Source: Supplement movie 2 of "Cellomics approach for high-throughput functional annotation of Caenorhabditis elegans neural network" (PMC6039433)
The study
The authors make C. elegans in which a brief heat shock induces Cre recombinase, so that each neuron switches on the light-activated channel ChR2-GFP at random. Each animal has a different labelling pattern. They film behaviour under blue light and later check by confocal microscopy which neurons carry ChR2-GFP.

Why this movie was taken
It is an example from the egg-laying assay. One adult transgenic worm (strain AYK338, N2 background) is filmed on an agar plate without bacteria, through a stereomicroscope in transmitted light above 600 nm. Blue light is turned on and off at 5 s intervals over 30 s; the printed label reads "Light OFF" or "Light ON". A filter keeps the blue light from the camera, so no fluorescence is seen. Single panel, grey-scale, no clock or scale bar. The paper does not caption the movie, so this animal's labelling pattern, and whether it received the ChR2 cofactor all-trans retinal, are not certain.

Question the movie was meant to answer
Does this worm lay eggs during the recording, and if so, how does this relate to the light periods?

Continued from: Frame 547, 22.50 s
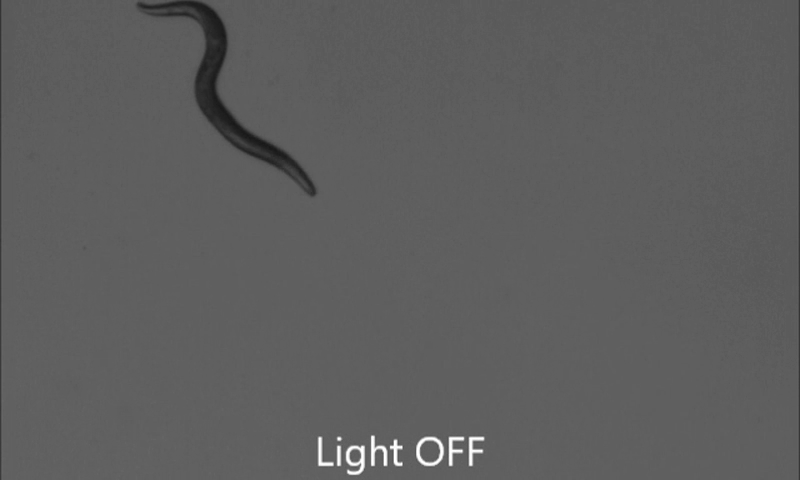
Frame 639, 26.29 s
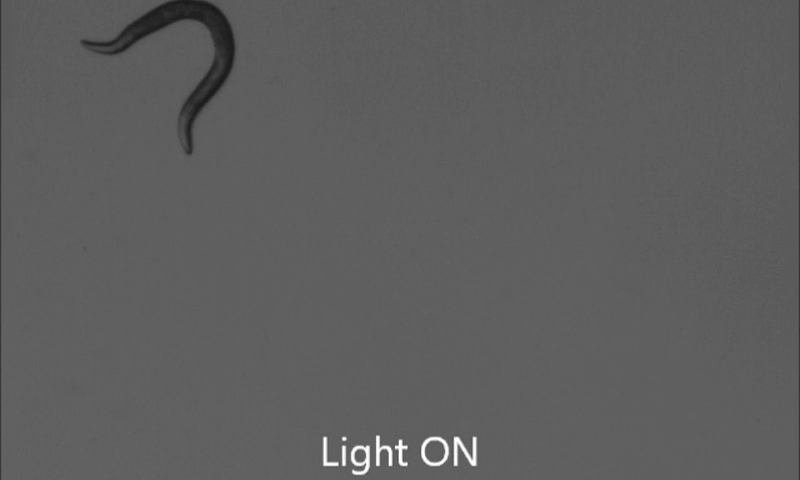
The worm continues its second reversal, now over 5 s long, but backward drive falters before it resumes. Until about 24.4 s the tail backs fairly slowly and the head is pulled in, while the neck bend stays nearly fixed on the agar as the body slides through it. A-type motor neurons are thus probably still sending waves from tail to head.

Between 24.4 and 25.0 s the head swings to the opposite side. The body then makes almost no progress from about 24.8 to 25.6 s, and the bend nearest the head shifts back into the neck. That could be a brief attempt to start a forward wave, with AVB- and AVA-type activity competing, but no forward run follows.

The neck starts bending again at about 25.6-25.8 s, just before the blue light comes on between 25.80 and 25.88 s; the tail is backing again by about 26.0 s. Backing thus resumes within about 0.2 s of onset, too close to say whether light reinforced it, and earlier reversals also faltered and recovered in darkness. The deep midbody bend has not become an omega turn.

No egg appears on visible agar, although the midbody touches the edge of view from about 24 s, so an egg just outside could be missed.

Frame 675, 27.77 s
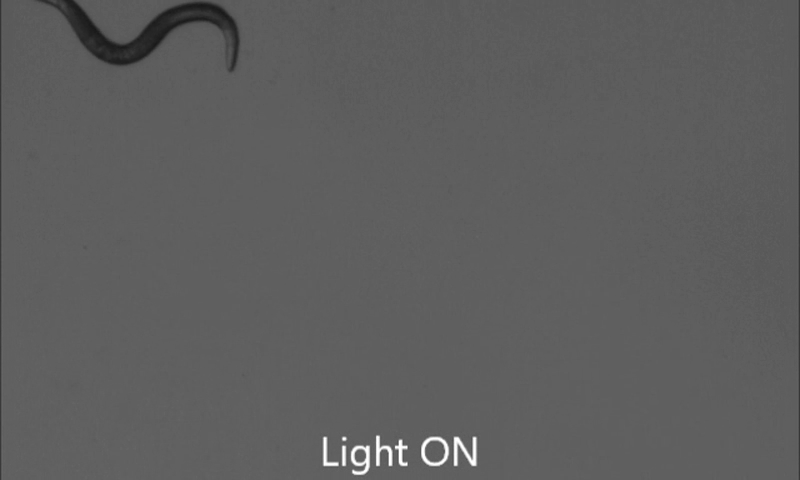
The worm sustains its second reversal under the third light period, now about 7 s after backing began, and the earlier faltering does not return. The tail backs out of view by about 27 s while the head is drawn after it at a fairly steady pace. The deep bend stays nearly fixed on the agar as the body slides through it, so it now lies just behind the head instead of at midbody, and the slight curve near the tail deepens into a full opposite bend. A-type motor neurons are thus probably sending another complete tail-to-head wave. The neck bend runs off the head by about 26.8 s, and no omega turn forms.

Light might have steadied this backing, but similarly regular backing occurred in darkness. Across three illuminations the worm began a reversal, crawled forward, then resumed a stalled reversal, so no consistent light-driven locomotor response is apparent.

The midbody, pale spots still inside, is back in view with no egg beside it; an egg just outside the view remains possible.

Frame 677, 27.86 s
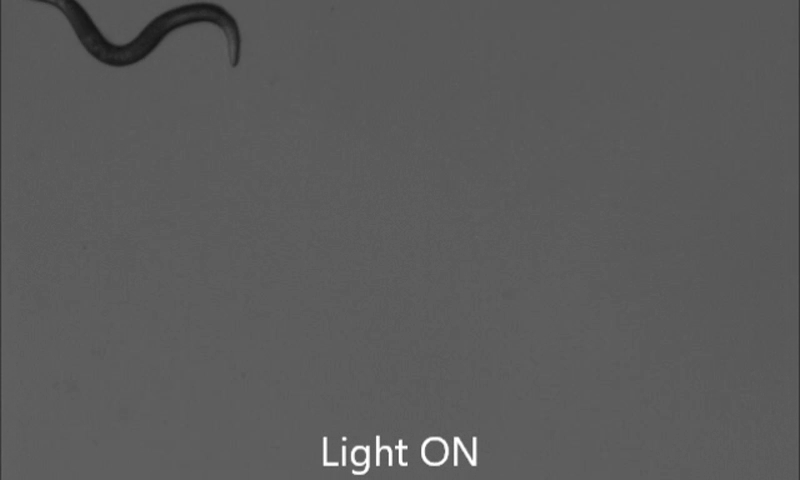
The worm is still backing under blue light, roughly 2 s into the third light period. Over 0.08 s the head tip is drawn a fraction of a body width toward the bend just behind it, while that bend and the opposite midbody bend keep their places on the agar. This fits the same tail-to-head wave continuing, probably still driven by A-type motor neurons. The head makes no independent swing, and nothing suggests a pause, a forward switch or an omega turn. The interval is too short to say whether light is affecting the pace.

The vulval muscles expel no visible egg: the midbody outline is unbroken and the agar exposed beside it is clear. Faint specks appear on agar well away from the worm, but they come from an image refresh across the whole field and are not newly laid eggs. The tail end remains out of view.

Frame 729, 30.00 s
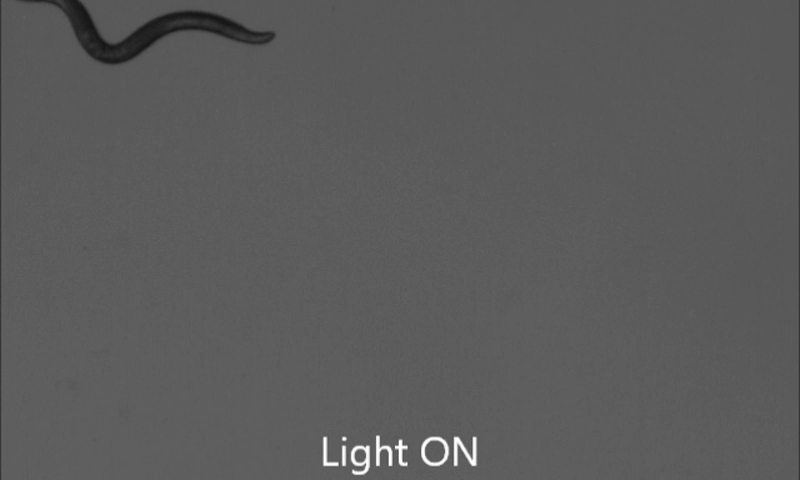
The worm's second reversal stops at about 28.0 s, about 2 s into the light, and its head reaches out again. The head bend opens fastest in the first 0.4 s, then more slowly, and by 29.63 s the tip has begun a slight opposite curve. Once backing has stopped, the midbody creeps forward by only about 1% of body length and then stays put, while the head goes on unwinding, so this is not just the backward wave running off the head. AVA/A-type drive has probably fallen while head motor neurons start a new bend, perhaps leading to a forward run, though no clear forward progress follows. The stall weakens the idea that light was steadying the reversal.

The pale-spotted midbody stays intact and no egg appears beside it. Through 30 s, then, the vulval muscles have laid no visible egg in light or darkness, although from about 24 to 27 s the midbody lay against the edge of view, where an egg could be missed. That gives no sign of HSN activation, but cannot exclude it: retinal may be absent, or lack of food and a quiet phase may suppress laying.

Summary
An adult hermaphrodite crawls by passing alternating body-wall muscle bends along its body. In other work, AVB and B-type motor neurons support forward waves, while AVA and A-type motor neurons support backward ones; here only muscle output is visible. The worm crawled forward slowly in darkness, at about 0.04 body lengths per second, and kept going when blue light came on at about 5.2 s. Its thrust faded from about 6.5 s, and it reversed from about 7.2 s, backing about three times faster than it had crawled. Backing outlasted light offset (about 10.3 s) and continued for roughly 8 s. It ended in darkness at about 15.1 s, some 0.3 s before light returned, and slow forward crawling followed under light. The worm slowed from about 19.7 s and began a second reversal at about 20.8 s, within about 0.2 s of light offset. This reversal stalled from about 24.8 to 25.6 s, resumed within about 0.2 s of the third light onset (about 25.85 s), then stopped at about 28.0 s as the head reached out. Some switches thus fell close to a light change and others did not, giving no consistent relation to light. Pale midbody spots, possibly eggs, stayed inside, and the vulval muscles expelled no visible egg.

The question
The worm laid no visible egg in light or darkness, so laying cannot be related to the light periods. The movie answers the first part fairly clearly and the second only partly: three illuminations failed to evoke visible laying. The agar beside the worm is clear at 0.00 s (dark), 7.83 s (light), 14.92 and 21.35 s (dark) and 30.00 s (light), and the greatest body width stays constant to within about 5%. In the study's other recording, filmed with the same light schedule, an egg bulges from the vulva within about 0.5 s after the first light period ends and widens the outline by a fifth or more, so an egg held at the vulva should have been recognisable here. From about 24 to 27 s the midbody lay against the edge of view, so an egg just outside could be missed, and the vulva is never resolved. In other work, HSN acutely increases both egg laying and locomotion (PMC10081309); neither consistently follows light here. The result gives no sign of HSN activation but cannot exclude it, because retinal and labelling are unknown and food was absent.

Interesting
1. The first reversal lasted about 8 s, outlived the light and gave way to forward crawling, still in darkness, without an omega turn. Such backing could reflect persistent AVA-type activity, spontaneous or light-triggered. The behaviour is clear; the cause is uncertain. Calcium imaging of AVA, with no-retinal and *lite-1* controls and confocal mapping, would test it.

2. Thrust faded for about 1 s before both reversals (6.5-7.2 s and 19.7-20.8 s). Forward AVB/B-type drive may fall before backward drive rises. With two events, confidence is low to moderate. Many spontaneous reversals should be tracked while imaging AVB and AVA together.

3. The head kept bending while the body barely advanced (20.77 s) and sometimes curled ahead of the backward wave (11.5 s). Head motor circuits may be partly independent of body drive, with tyramine suppression from RIM incomplete. The mismatch is fairly sure, the mechanism a guess. Comparing *tdc-1* mutants, or imaging RIM and the SMD or RMD head motor neurons during reversals, would test it.

